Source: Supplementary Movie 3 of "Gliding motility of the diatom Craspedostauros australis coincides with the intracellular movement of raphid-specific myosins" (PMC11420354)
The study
The authors ask how the raphid diatom Craspedostauros australis, a single-celled alga with a rigid silica wall, glides on surfaces. They tag actin and four myosins found only in raphid diatoms (CaMyo51A-D) with GFP and film them in living cells to test whether they could take part in gliding.

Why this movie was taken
It is the CaMyo51A example in a set showing each tagged myosin in a gliding cell. The living, untreated cell expresses CaMyo51A with GFP at its C-terminus and is filmed on a coverslip by TIRF microscopy, which lights only a thin layer near the glass. Upper panel: GFP (green) and chloroplast autofluorescence (magenta; two chloroplasts, used to track the cell). Lower panel: the GFP channel alone in grey, shifted and rotated by computer to cancel the cell's own movement; the moving tilted borders and black areas come from this registration. Brightness can also change with distance from the glass. One frame every 0.1 s, 0 to 25 s; clock printed. Scale bar 5 µm.

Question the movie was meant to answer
While the cell glides, does CaMyo51A-GFP signal move within the cell, and if so, how does that movement relate to the cell's own?

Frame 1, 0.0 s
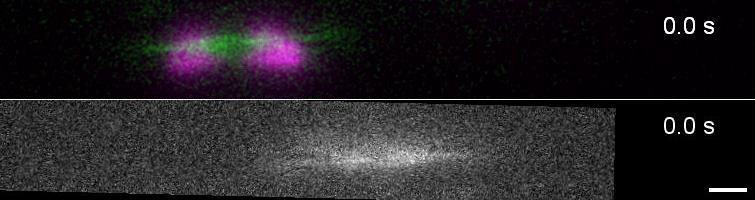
The raphid diatom *Craspedostauros australis* is a single cell sealed in rigid silica, so it cannot crawl by changing shape. In raphid diatoms generally, adhesive mucilage strands are secreted through the raphe, a slit along the valve, and two actin bundles lie just beneath it inside the plasma membrane. The long-standing model is that myosins walking on these bundles pull on membrane components linked to the strands; because the strands stick to the substrate, the cell is pushed the opposite way. CaMyo51A would fit that role if it travelled along the raphe in a way coupled to gliding, and in the cell's frame a force-producing motor should move opposite to the cell's travel.

Here the cell holds CaMyo51A-GFP close to the glass in a narrow line along its long axis, roughly 25-30 µm, as expected for a motor near the raphe-associated actin, although actin itself is not labelled. The line is brightest just either side of mid-cell and thins toward both tips. Between the two chloroplasts the signal is broader and the line itself slightly dimmer, probably because a pool in the central cytoplasm overlies it. Within the line the motor is uneven, but noise hides any clear single spots. One frame cannot show whether the cell is gliding or the motor is moving.

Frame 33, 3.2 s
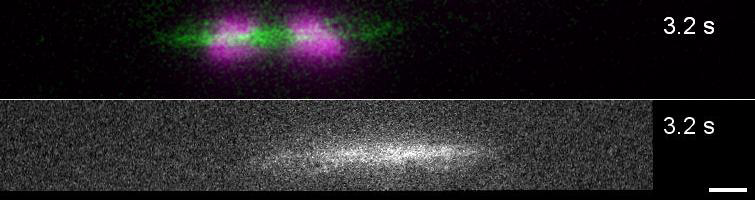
The cell is gliding along its long axis. Both chloroplasts advance together by about 5 µm in 3.2 s, averaging roughly 1.6 µm/s, with a peak near 2 µm/s at about 2 s. Their spacing shrinks by only about 0.5 µm, so the whole cell is being carried while it also turns slightly.

CaMyo51A stays on the raphe-parallel line and in the central pool, both travelling with the cell. The whole line first brightens together; after about 2 s the trailing half goes on brightening while the leading half fades back. The registered view agrees: it shows the cell end for end, putting its brighter side at the rear. Motors gathering at the rear would look like this, but the cell also rolls. Between about 2 and 2.7 s the chloroplasts swing from one flank to straddle the line more evenly, and the trailing chloroplast is brighter than at the start. The rear half has therefore probably come closer to the glass, which would brighten motor and chloroplast alike.

No discrete spot can be followed from frame to frame, so rearward transport is not shown.

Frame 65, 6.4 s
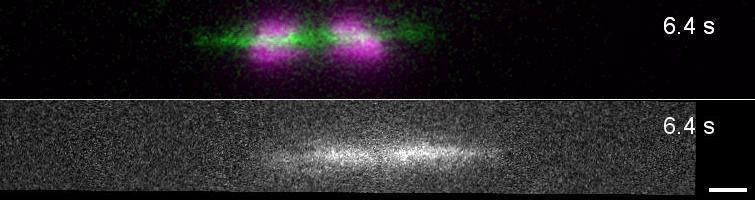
The cell keeps gliding the same way, but in two phases: it slows to roughly 1 µm/s until about 5 s, then surges to nearly 3 µm/s at about 5.6 s. CaMyo51A changes alongside: its line is weak and diffuse during the slow phase, then brightens and sharpens from about 5.2 s as the cell accelerates. The rearward brightening noted at 3.2 s therefore faded.

By 6.4 s the motor lies in two bright stretches, the trailing one stronger, with a dimmer gap between the chloroplasts. This fits the two raphe branches, which in *C. australis* are separated by a central nodule whose vicinity curves away from the substrate [PMC13056149], leaving motor there farther from the glass. Both chloroplasts fade and brighten with the motor, so the whole cell has probably lifted a little and then settled closer as it surged. More motors engaging the actin as traction rises would also brighten the line, but would not brighten chloroplasts.

A compact spot appears about 8 µm ahead of mid-cell between 5.6 and 6.0 s. It keeps that place in the cell before blending into the line, so it is carried forward and does not walk rearward.

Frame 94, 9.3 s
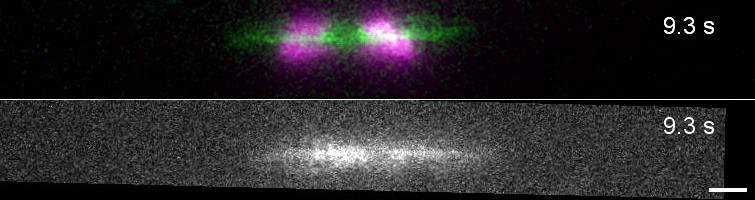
The cell keeps gliding the same way at about 1.4 µm/s, covering about 4 µm, while the CaMyo51A signal swaps ends. At 6.9 s the trailing stretch is still stronger; by about 8.3 s the two are similar, and by 9.3 s the motor is brightest just ahead of mid-cell, beneath the leading chloroplast. In the end-for-end registered view, this is a shift toward the front.

A sustained rearward flow of motors would not produce that redistribution. Forward transport does not fit either: no patch is seen crossing the mid-cell gap, and the final loss at about 9.1-9.3 s dims the outer trailing half, some 10 µm of line, by about a fifth at once. The leading chloroplast brightens with the leading stretch, and the trailing chloroplast dims with the trailing one. The rigid cell is therefore probably rocking, with its front moving closer to the glass and its rear lifting. In *C. australis*, gliding cells are known to pivot one raphe branch off the substrate [PMC13056149], although contact itself is not imaged here.

The swap occurs without reversal or a lasting speed change, so signal strength is a poor guide to traction. Directed CaMyo51A transport remains undemonstrated.

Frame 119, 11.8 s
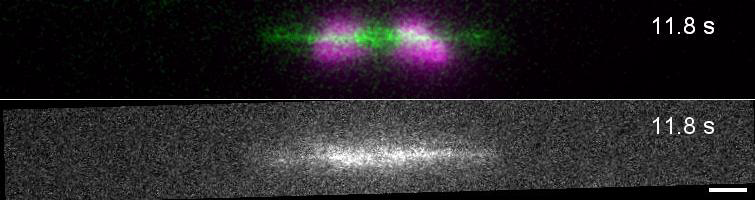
The cell keeps gliding the same way but speeds up, from about 1.1 µm/s at first to roughly 2.5 µm/s after 11 s, covering about 4.5 µm in all. The motor line turns by only about 1.5°, so the push stays close to the cell's long axis.

CaMyo51A stays on the raphe-parallel line and evens out along it. The front bias lasts until about 11 s; then the outer part of the leading stretch fades by roughly a quarter within half a second, just as the cell surges. The inner leading stretch stays bright, the trailing stretch recovers modestly as a thin line, and the dim mid-cell gap becomes less marked. No patch travels rearward to account for this. At the same moment the leading chloroplast dims and its signal shifts to one flank, so the front of the cell has probably lifted slightly and rolled.

The surge thus coincides with a change in how the cell sits on the glass; a shift in adhesive contact could cause both, though strands are not visible. Brightness itself moves the opposite way to the brightening near 6 s. Individual motors could still be walking unseen within this dense, noisy signal.

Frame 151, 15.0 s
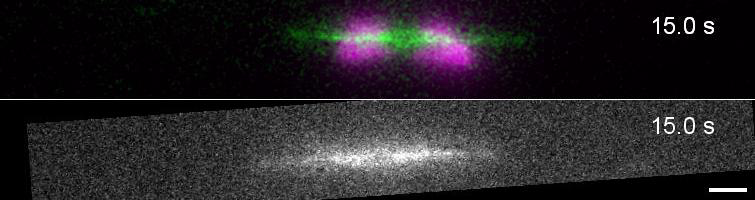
The cell keeps gliding the same way but loses the speed it gained after 11 s. It covers only about 3 µm, slowing from roughly 1.5 µm/s at first to about 0.8-0.9 µm/s by the end, so net thrust has fallen or adhesive drag has risen.

CaMyo51A rebalances toward the rear as the cell slows. Between 12.9 and 13.9 s two bright stretches flank a dimmer mid-cell gap, the trailing one becoming stronger. By 15.0 s both have softened into a thinner, more continuous line. These stretches ride forward with the chloroplasts and brighten and fade nearly in place, as expected if the motor stays along the two raphe branches while its local amount or closeness to the glass changes; rearward flow would have displaced them.

Rear brightening now accompanies slowing, the opposite of 6 s, further weakening a link between signal strength and thrust. The leading chloroplast stays offset to one flank, so slight rolling or tilting may contribute.

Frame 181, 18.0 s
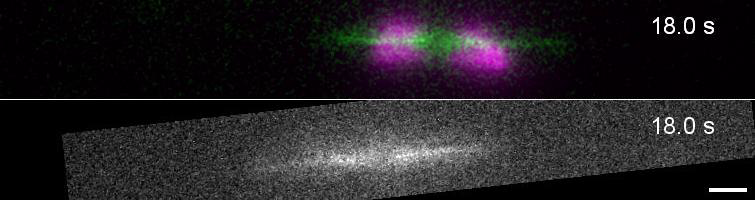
The cell keeps gliding the same way and regains speed, from about 0.7-1 µm/s just after 15 s to a peak of roughly 2.4 µm/s between 17.0 and 17.5 s, easing to about 1.6 µm/s by 18.0 s and covering nearly 5 µm. Traction has recovered or adhesive drag has dropped, probably as strands let go or new ones take hold.

CaMyo51A fades as the cell accelerates. The line and the pool between the chloroplasts are bright until about 16.5 s; by about 17 s both have dimmed along the whole cell, leaving two thinner stretches along the presumed raphe branches, the trailing one slightly clearer. Losses at the centre, front and rear occur together, and no patch moves out toward either end, so this is not transport. Both chloroplasts also dim slightly, so the whole cell has probably lifted a little from the glass as it sped up.

Acceleration with fading, unlike the brightening near 6 s, again argues against overall signal tracking thrust. The growing tilt of the motor line in the registered view probably comes from aligning on chloroplasts that are offset sideways, since the line barely turns in the original view.

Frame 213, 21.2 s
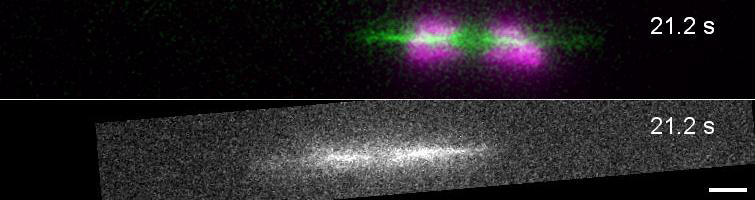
The cell keeps gliding the same way, covering about 4.4 µm. It slows to roughly 0.8 µm/s between 18.5 and 19.6 s, then recovers to about 1.7 µm/s, so thrust and adhesive drag still fluctuate without any reversal.

CaMyo51A brightens and sharpens as speed recovers. The trailing stretch strengthens from about 19.5 s, and around 20.2 s both stretches and the central pool rise together. By 20.7-21.2 s two thin stretches flank the diffuse pool, the trailing one strongest and the leading tip still faint. Both chloroplasts brighten too, and their signal flanks the line more evenly, so the cell has probably settled and rolled to face its raphe to the glass more squarely.

One faint spot in the trailing tip region departs from this pattern. From about 19.8 to 21.2 s it slips rearward within the cell by nearly 1 µm, at roughly half the cell's speed. It could be a small CaMyo51A cluster moving on actin, but one weak spot near the noise cannot establish flow, and the main stretches brighten in place without crossing mid-cell. Brightening with acceleration recalls 6 s but contrasts with 18 s, so signal strength still does not reliably track speed.

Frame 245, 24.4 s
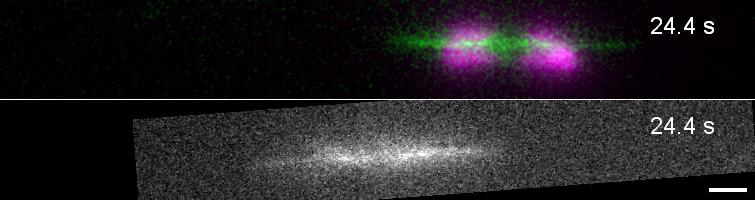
The cell keeps gliding the same way in a slow-then-fast pattern: it creeps at roughly 0.7-1.2 µm/s until about 22.8 s, bursts to about 2.5-3 µm/s near 23.2 s, then settles to about 1.5 µm/s, covering nearly 5 µm in all. Adhesive drag has probably given way briefly, or more strands are pulling.

CaMyo51A again does not brighten with this surge. Its two stretches and the pool dim together at about 23.1 s, along the whole cell, and stay weak; the trailing stretch partly recovers by 24.4 s, but the leading tip stays faint. At the burst both chloroplasts also dim slightly, and the leading one shifts farther to one flank, so the cell has probably lifted and rolled as it broke forward. The faint trailing-tip spot seen earlier slips only a little farther and is lost by about 22.5 s. No patch crosses mid-cell, and the central pool still fills a diamond between the chloroplasts, as expected for cytoplasm occupying that gap.

Over the run so far, most visible CaMyo51A rides with the cell and fluctuates in place. No coordinated movement with gliding appears, which gives no support for a force-producing role, although motion of single motors hidden in the noise cannot be excluded.

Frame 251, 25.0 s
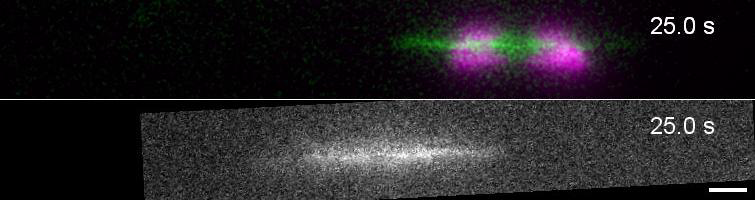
The cell is still gliding the same way as the recording ends, covering about 1.1 µm in 0.6 s (roughly 1.8 µm/s). Traction therefore holds slightly above its level just before 24.4 s but below the burst near 23 s, with no stop or reversal.

CaMyo51A hardly redistributes. The trailing stretch, the pool between the chloroplasts and the weak signal toward the leading tip all advance with the cell. The thin line over the leading chloroplast softens slightly, and the leading chloroplast's signal sits a little less to one side. A small roll probably explains both better than motors leaving the actin.

At 2 µm/s, a patch moving steadily rearward would shift by over 1 µm within the cell here, yet none does. This final stretch supports the earlier reading: most visible CaMyo51A is carried with the cell, with no detectable coordinated flow, though sparse walking motors could be hidden.

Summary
Raphid diatoms are thought to glide by pulling, from inside, on adhesive strands that emerge through the raphe, with myosins on raphe-associated actin as candidate motors. Here one cell glides in one direction for 25 s. Its two chloroplasts advance together by about 37 µm, averaging 1.5 µm/s. Its speed varies from roughly 0.7-1 µm/s (for example near 14, 19 and 22 s) to 2-3 µm/s (near 2, 6, 11, 17 and 23 s), with no reversal, so the balance of thrust and drag fluctuates.

CaMyo51A-GFP stays in a thin line along the long axis and in a diffuse pool between the chloroplasts, both carried with the cell. The line is nearly always dimmer at mid-cell and often looks like two stretches (6.4 and 21.2 s), probably along the two raphe branches. The trailing stretch is stronger at those times, the leading one near 9.3 s. These changes occur largely in place, often across half or all of the cell within about half a second, and the chloroplasts brighten and dim with them, so rocking, lifting or rolling probably causes much of them.

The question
The movie answers this partly. CaMyo51A-GFP shows no detectable coordinated movement within the cell. It is carried with the cell, while its brightness fluctuates. At 0.0, 6.4, 15.0, 21.2 and 25.0 s the signal keeps to the same axis, with no lasting build-up at one end, and the mid-cell gap keeps its place. The one exception is a faint spot near the trailing tip that slips rearward by about 1 µm between about 20 and 22 s, more slowly than the cell advances. In the study's companion movie of a gliding CaMyo51B cell, by contrast, rearward streaks at roughly 2-3 µm/s cross both halves of the cell; nothing comparable appears here. Brightness also does not track speed: it rises with acceleration near 6 s but falls near 17 and 23 s. The movie therefore gives no support for CaMyo51A driving gliding. Single motors or a minor moving fraction could be hidden by noise, and one cell without reversals cannot exclude a role.

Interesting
1. The two stretches trade brightness around mid-cell (6.4, 9.3, 21.2 s). The cell may rock so that different parts near the glass, or CaMyo51A may exchange locally with actin. The pattern is certain, and I favour rocking: in each half the chloroplast signal rises and falls closely with the motor (correlation about 0.9), and *C. australis* is known to lift one raphe branch while gliding [PMC13056149]. The motor varies more than the chloroplasts, which could reflect its shallower position or some real exchange. A co-expressed immobile raphe or plasma-membrane marker would separate these.

2. A diffuse CaMyo51A pool persists between the chloroplasts (15.0, 21.2, 25.0 s). It could be unbound motor in central cytoplasm, or motor serving organelles or vesicles. Its presence is certain, its function unknown. Photobleaching, with free GFP and vesicle markers as comparisons, would test for binding and exchange.

3. The five strongest speed surges each come close to a rapid change in motor brightness or chloroplast offset, brightening near 6 s and fading near 11, 17 and 23 s. Adhesive contacts may let go or shift, tipping the cell and freeing it to surge; or a faster cell may simply cross uneven glass or illumination sooner. The coincidence is fairly certain, the cause speculative, and other motors may set the thrust. Interference reflection imaging of raphe contact, with labelled strands and CaMyo51B-D, could distinguish these.

